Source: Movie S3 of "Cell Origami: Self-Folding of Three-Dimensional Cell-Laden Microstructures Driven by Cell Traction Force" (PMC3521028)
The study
The authors grow adherent cells across neighbouring micro-fabricated parylene plates and study how cell traction force, the contractile pull of cells toward their own centre, acts on plates of different layouts once these are freed from the glass.

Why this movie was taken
It shows one plate layout, six square plates arranged as a cross, without flexible joints between them. The cells are NIH/3T3 fibroblasts on fibronectin-coated plates; the surrounding glass is coated with MPC polymer, which prevents cell adhesion. A thin gelatin layer lies under the plates. In this approach a glass tip held by a micromanipulator pushes plate edges by hand to trigger detachment. Single-panel phase contrast time-lapse, no fluorescent markers. The label reads "speed: x5"; no clock is printed and the frame interval is not stated. The scale bar is unlabelled, probably 50 µm as in the matching figure.

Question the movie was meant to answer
What happens to the plates and the cells on them, in position and shape, when plate edges are pushed with the tip?

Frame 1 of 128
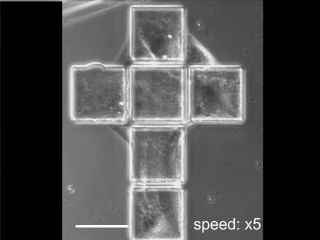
NIH/3T3 fibroblasts are stretched over six fibronectin-coated plates and hold tension across the gaps between them. Fibroblasts normally grip fibronectin through integrins clustered in focal adhesions, and myosin II pulling on actin bundles draws those adhesions toward the cell centre. On fixed plates this contraction is nearly isometric: the cells pull, but the plates, held to the glass through the gelatin, bear the load. MPC keeps cells off the surrounding glass, so their available anchorage is the plates and their neighbours.

With no flexible joints, cells bridging the gaps are probably the main mechanical link between plates. Pushing a plate edge should break its hold on the glass and test whether stored and ongoing traction can move it, and whether the cells stay attached and shorten as it moves.

For now the cross lies flat and its plates are in register, so the anchorage is still resisting the pull. Cells are spread thin, with fibrous texture across several plates. At the inner corners of the cross, cell edges run straight from arm to arm over non-adhesive glass, most clearly between the short arm and one side arm, as expected of a cell margin under tension. What is probably the glass tip waits beside the short arm, not yet touching a plate.

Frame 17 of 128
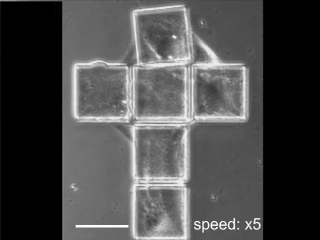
The short-arm plate has shifted on the glass, but the fibroblasts keep it tethered rather than visibly pulling it further. The tip, now confirmed as the object that was waiting there, pressed the plate's outer corner, and the plate turned by about 7 degrees from one frame to the next. Its inner corner on the pushed side closed onto the central plate. This fast step coincides with contact, so the push explains it better than contraction does.

Once the tip withdrew, the plate stayed turned by about 6 degrees, with no clear further rotation or folding. Its grip on the gelatin has slipped or partly failed, but whether it is fully free cannot be told. It probably rests in a new balance between cell tension, remaining adhesion or friction on the gelatin, and contact with the central plate.

The cells held on: debris and cell texture moved with the plate, and the straight-edged web to the side arm still spans the corner, so adhesions and bridging cells survived. The other five plates keep their register, probably because their own anchorage still resists traction.

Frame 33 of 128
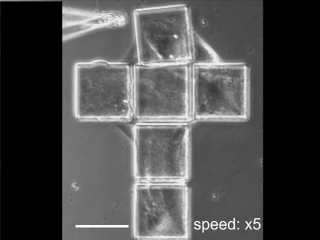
The fibroblasts and plates are in a mechanical standstill: the short-arm plate keeps the tilt the push gave it, with no further turning, lifting or sliding that stands out from the small drift of the whole field. The tip has come back beside this plate but has not clearly touched it, so the interval works as an unpushed control.

Elastic tension in stress fibres is known to relax over a few seconds when a fibre is cut (PMC3325979), whereas fresh myosin-driven contraction and adhesion remodelling usually take longer. The lack of recoil or creep therefore suggests that something still balances traction, probably remaining gelatin adhesion, friction or contact with the central plate.

The cell webs on both sides of the short arm keep their taut edges, so the bridging cells have neither torn nor visibly shortened. The other five plates stay in register.

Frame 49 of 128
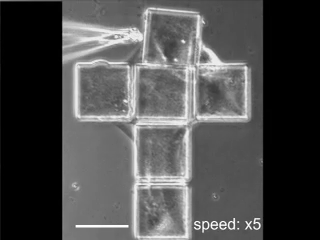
The fibroblast sheet is now behaving as an elastic coupling between plates. A first push turns the short-arm plate back almost into register, and it stays there once the tip withdraws. A second, harder push swings it past upright toward the side arm, tilting the central plate and turning the side-arm plate the opposite way, so that a wedge opens between them. As the tip backs off, both neighbours return to register within a few frames and the short-arm plate swings most of the way back.

Such quick recoil fits stretched actin bundles and cell bodies releasing stored energy better than new myosin contraction, although sheared gelatin could also act as a spring. The earlier idea of firm anchorage therefore weakens for the central plate and this side-arm plate.

The web on the compressed side bows outward, probably slackened faster than it can contract, while the opposite web still spans its corner. The tip still sits against or very near the plate, so its remaining tilt may not be a free balance.

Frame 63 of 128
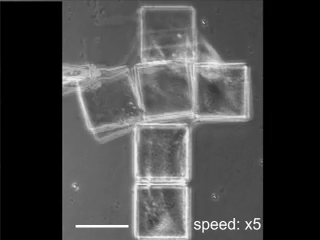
The fibroblast-coupled array is being driven again after holding still. Once the tip backs away from the short-arm plate, the plate keeps its tilt and the web beside it stays bowed. The remaining tilt is therefore held without the tip, probably by friction, residual gelatin adhesion or contact balancing cell tension, and that web is not visibly shortening over this time.

The tip then shoves the other side-arm plate, which swings inward and turns the central plate the same way, but less. The short-arm plate, not touched directly, now has an outline nearly upright. Edge contact probably transmits the compression, while bridging cells supply tension. The far side arm and lower two plates stay nearly in register, suggesting firmer hold or weak load transfer.

Faint extra edges cross the short-arm plate, whose outer part has lost its cell texture. It may be lifting or folding, but this frame appears to blend several moments, so neither folding nor cell detachment is established.

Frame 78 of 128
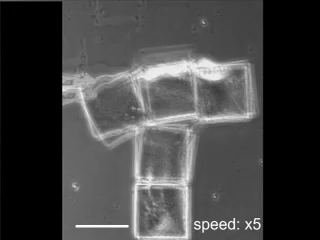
The fibroblasts have folded the short-arm plate up out of the plane, with their bridging bodies serving as the hinge. Its visible length drops to a little over half within two frames, while the tip is pressing the side arm, and then to roughly a third as its outer edge blurs out of focus, confirming that the earlier faint edges marked lifting. The tip was never on this plate during the fold, and folding continued after it withdrew, so traction is probably the drive; that shove or the earlier pushes likely broke the last adhesion. After the fast start the angle does not stop but creeps steadily up to the next push, as expected of slower myosin-driven shortening, or of stored tension working against drag, cell crowding and plate contact.

The cells along the fold and the bowed web gather into thick, phase-bright masses, and separate strands merge into one ridge while the plate creeps. This fits continued actomyosin shortening and cell rounding.

The pushed side-arm plate recoils slightly but stays tilted and flat, so release in-plane need not produce folding. In the latest push, again a blended frame, the nearer lower plate also tilts, suggesting its anchorage is weakening.

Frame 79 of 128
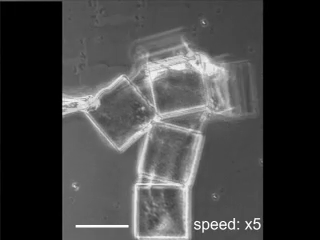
The fibroblasts now appear to be folding the far side-arm plate, which the tip never touched. Its visible width drops to about half or less, with its inner edge still beside the central plate, so it is turning about the cell-bridged seam. The shove, passed across the central plate, probably broke its last adhesion and let stored tension in the actin bundles act. Compressive buckling could have helped, because the tip is still pressing. Several moments overlap here, so the collapse looks fast but its final angle is uncertain. The firmer hold suggested earlier for this plate has now failed.

The short-arm plate partly reopens at the same moment, its visible length nearly doubling. Its fold is therefore reversible, held by a balance of forces that the shove, the tilting central plate or tension passed to the new fold can shift.

The pushed side arm swivels strongly yet stays flat, perhaps because the tip holds it and it pivots on one corner. The upper lower-arm plate turns by about 13 degrees the opposite way to the central plate, opening a wedge still spanned by a straight-edged cell sheet, so those bridging cells stretch without tearing fully. The end plate stays put, probably still anchored.

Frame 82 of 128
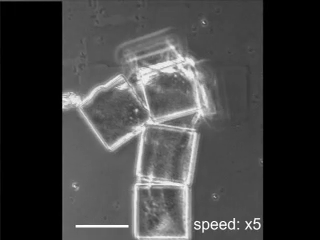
The fibroblasts finish swinging the far side-arm plate up to nearly edge-on, with bridging cells again serving as the hinge. Its visible width collapses to a narrow ridge while the tip and the other plates barely move, so cell tension now explains the fold better than compressive buckling. The speed suggests prestressed actin bundles shortening as the load disappears, with myosin perhaps sustaining the pull. The angle then holds for the next two frames. The short arm meanwhile stays partly reopened, so the two folds do not share one resting angle. The faint square left outside is probably the plate's footprint on the glass, although a residual blended image is possible.

As the tip backs off, the upper array shifts toward it and the upper lower-arm plate turns partway back toward upright, narrowing the wedge. Bridging cells probably recoil and carry this motion, though the plate could also stick to the tip. Bright cell material gathers at the pushed side arm's inner upper corner, consistent with slackened web cells bunching, yet that plate remains flat. The end plate holds position.

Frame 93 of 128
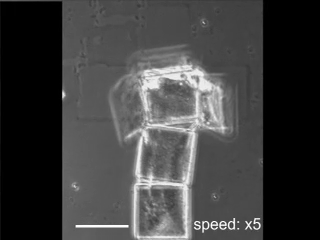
The fibroblasts now fold the pushed side-arm plate, and they do it only after the tip has let go. With the tip clear, the plate first turns back toward register while its outer edge slowly blurs as it rises. It then swings up quickly, and its visible width falls to roughly half with the inner edge still seated along the cell-bridged seam. The delay fits the tip, and then perhaps remaining gelatin adhesion, holding the plate down against traction until a last patch peeled and the prestressed actin bundles shortened. In-plane release therefore merely preceded folding here.

The central plate turns back at the same moment, roughly halving the wedge as its bridging strand shortens, while the short-arm plate looks steeper. The far side-arm plate instead widens again, so its angle did not hold as noted; probably the shared cell sheet redistributed load, or the central plate levelled. Faint squares remain on the glass at both side-arm sites, supporting footprints. The lower two plates stay flat, probably still anchored.

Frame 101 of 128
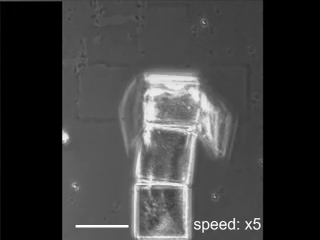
The fibroblasts pull the upper array into a tighter, steeper shape after a spell of slow creep. The short-arm plate stands close to edge-on, its blurred outer part drawn down to a narrow band at the seam, and the side arm pushed last is also more foreshortened. The central plate turns back toward register and its wedge nearly closes, so the bridging cells there have probably shortened. Its own exposed face now looks shorter too, so it is probably starting to rise off the glass.

The far side arm swivels with it, its outer end swinging toward the lower arm, as expected if cells on its seam bind it to the rising central plate.

Bright, thick cell material now lines the pushed side arm's seam as well as the short-arm seam, consistent with shortening and rounding, though steep plates also scatter light. A last patch of adhesion under the central plate may have failed. The change is abrupt, however, and the parked glass tip slides along the edge of the view in these same frames. It stays about three-quarters of a plate width from the nearest plate, so no contact is seen, but stirred fluid or an unseen touch could have helped the release. The lower two plates stay flat and unmoved, probably still anchored.

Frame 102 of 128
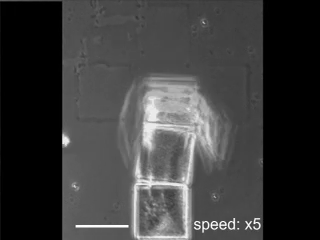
The fibroblasts are now lifting the central plate itself, with the cells along its seam to the upper lower-arm plate acting as the hinge. That seam stays put while the short-arm edge of the central plate sweeps toward it, so the plate's exposed face shrinks to a narrow band. The folded short arm rides along, and the outer ends of both side arms swing toward the lower arm, as expected if cells still bind them to the rising plate. No tip is seen touching the array, so released traction is the likelier drive, probably after the last gelatin hold under the central plate failed. Overlapping moments in this frame make the motion look fast but leave its angle uncertain.

The tip has all but come to rest at the edge of the view, yet the central plate keeps rising. A brief stir of the fluid therefore explains this step less well than cell tension, although it could have set off the release. The lower two plates remain flat, probably anchoring the fold.

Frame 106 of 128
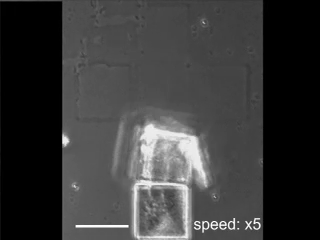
The fibroblasts carry the central plate up to nearly edge-on, closing the array over the upper lower-arm plate. The central plate's exposed band shrinks steadily to a narrow bright ridge at its hinge, while both side arms swing in to stand along that plate's flanks, roughly as box walls. The tip stays parked clear of the array, so cell traction after release probably drives this; the progressive motion suggests shortening against fluid drag or peeling gelatin rather than one elastic snap.

Bright, thick material now fills the hinge's two ends, where cells have probably bunched and rounded, though steep plates also scatter light.

The upper lower-arm plate looks hazier, its outline has dulled, and the seam that served as hinge has moved toward the end plate, shortening this plate's exposed face by roughly a fifth. It is probably starting to tilt, although the folded plates may overhang it and hide part of its face. The end plate stays sharp and still, probably the remaining firm anchor.

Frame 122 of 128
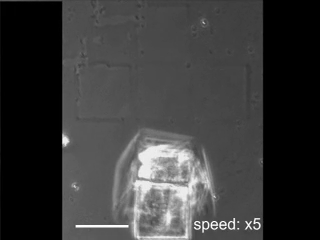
The fibroblasts are now lifting the upper lower-arm plate, with the cells along its seam to the end plate as the hinge, so the half-closed box tips over the end plate. That seam holds its place while the lifting plate's exposed face shortens by roughly a third. The central plate's far edge blurs to a soft band, and the side walls now reach down alongside the end plate. The tilt that seemed to be starting is therefore real.

The walls shift quickly at first, then the tilt creeps on while the tip end stays parked at the edge of the view, well clear of the box. Progressive myosin-driven shortening, slowed by drag or peeling gelatin, would fit. Bright material spreads along the lifted edge and one flank, probably bunched cells, while fine strands by the opposite wall may be stretched cells.

The end plate gains haze and streaks while its outline stays put, so the box probably overhangs it rather than lifting it. Its anchorage still appears to hold.

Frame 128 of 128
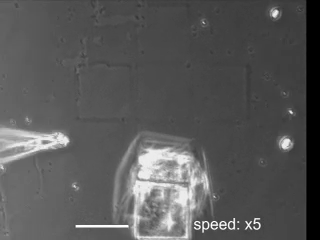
The fibroblasts keep tipping the half-closed box over the end plate, but only by slow creep. The seam to the end plate holds still while the lifted plate's exposed face shortens a little more, the box's far edge draws slightly toward that seam and the outer side wall edges inward. Steady, small movement fits myosin-driven shortening near a balance with drag, crowded cells or plate contact better than another elastic release.

The glass tip, fully visible in the last frame, is parked well clear of the array, where its end has stayed throughout this interval. Without visible contact, traction remains the likelier drive.

Cell material on the lifted plate stays bright but breaks into streaks, perhaps as bunched cells reorient, although the changing tilt also alters the scatter. The end plate keeps its outline, so its anchorage probably holds and leaves folding incomplete, with faint plate footprints left behind.

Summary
NIH/3T3 fibroblasts grip fibronectin on the plates and bridge the gaps, so their traction is carried by the glass until a plate detaches. The bridging cells then act as hinges and probably as motors. No clock is shown, so times are frame numbers.

At frame 1 the cross is flat. Early pushes turn the short-arm plate in-plane, with partial elastic recoil around frame 49. It folds up from frames 62–64, while the tip presses the side arm, and creeps steeper until frame 77. The untouched far side arm folds at frames 79–82, as the short arm partly reopens. The pushed side arm folds at frames 89–93, after the tip lets go. The central plate lifts at frames 101–106 with no tip contact visible, carrying the arms with it. The upper lower-arm plate probably starts to tilt by frame 106, clearly does so by 122, and creeps until frame 128. The end plate stays in place, probably anchored. Fast steps probably combine stored tension with failing gelatin adhesion; slow creep fits continued myosin-driven shortening. Blended frames limit any speed estimate, and the distant tip moves during the step at frames 99–101.

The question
The movie answers this clearly for position, partly for cell shape and cause. Pushed plates first slide and rotate in-plane, dragging neighbours (17, 49, 63, 79). Released plates then swing upward about cell-bridged seams (78, 82, 93), and the array folds progressively into a tilted, irregular, half-closed box (102, 106, 128). Without flexible joints, plates swivel and lose register, although no cell-bridged seam is seen to part completely. Cell webs bow, and bright, thick material gathers at the seams, consistent with shortening and rounding. Folding without visible tip contact supports traction as the drive. Other movies of the study agree: in Movie S1 pushed plate pairs turn in-plane first and fold after the tip leaves, while pairs not yet pushed stay flat, and in Movie S6 cross-shaped arrays fold over about 70 h by its clock with no tip in view. In later work the same cells folded plates within 2 min once an alginate layer was dissolved, against 3 days on gelatin (PMC5852161), so detachment probably sets the overall pace. Among the movies examined there is no inhibitor or cell-free control. The end plate's release is never shown.

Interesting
1. Folding has fast steps and slow creep (62–77, 102–106, 122–128). This could separate stored stress-fibre tension from ongoing myosin work. Moderately sure, since drag or peeling gelatin could also set the pace. Test: add blebbistatin before or just after release, and sever bridging cells by laser, with time-stamped imaging.

2. Load seems shared across the sheet: the short arm reopens as the far side arm folds (79), then steepens as the far arm reopens and the opposite arm folds (89–93). Cells might redistribute tension between seams, but central-plate tilt and the push itself could mimic this. Low to moderate confidence. Test: cut one seam and track the other plates' angles in three dimensions.

3. A web bows when its plates approach (49), and bright masses later thicken at the seams (78, 106). Cells that lose resisting load may slacken, then shorten, round and remodel their adhesions. Fairly sure of the bowing, less of remodelling, because tilted plates scatter light. Test: image F-actin and paxillin confocally during release, with a viability dye.

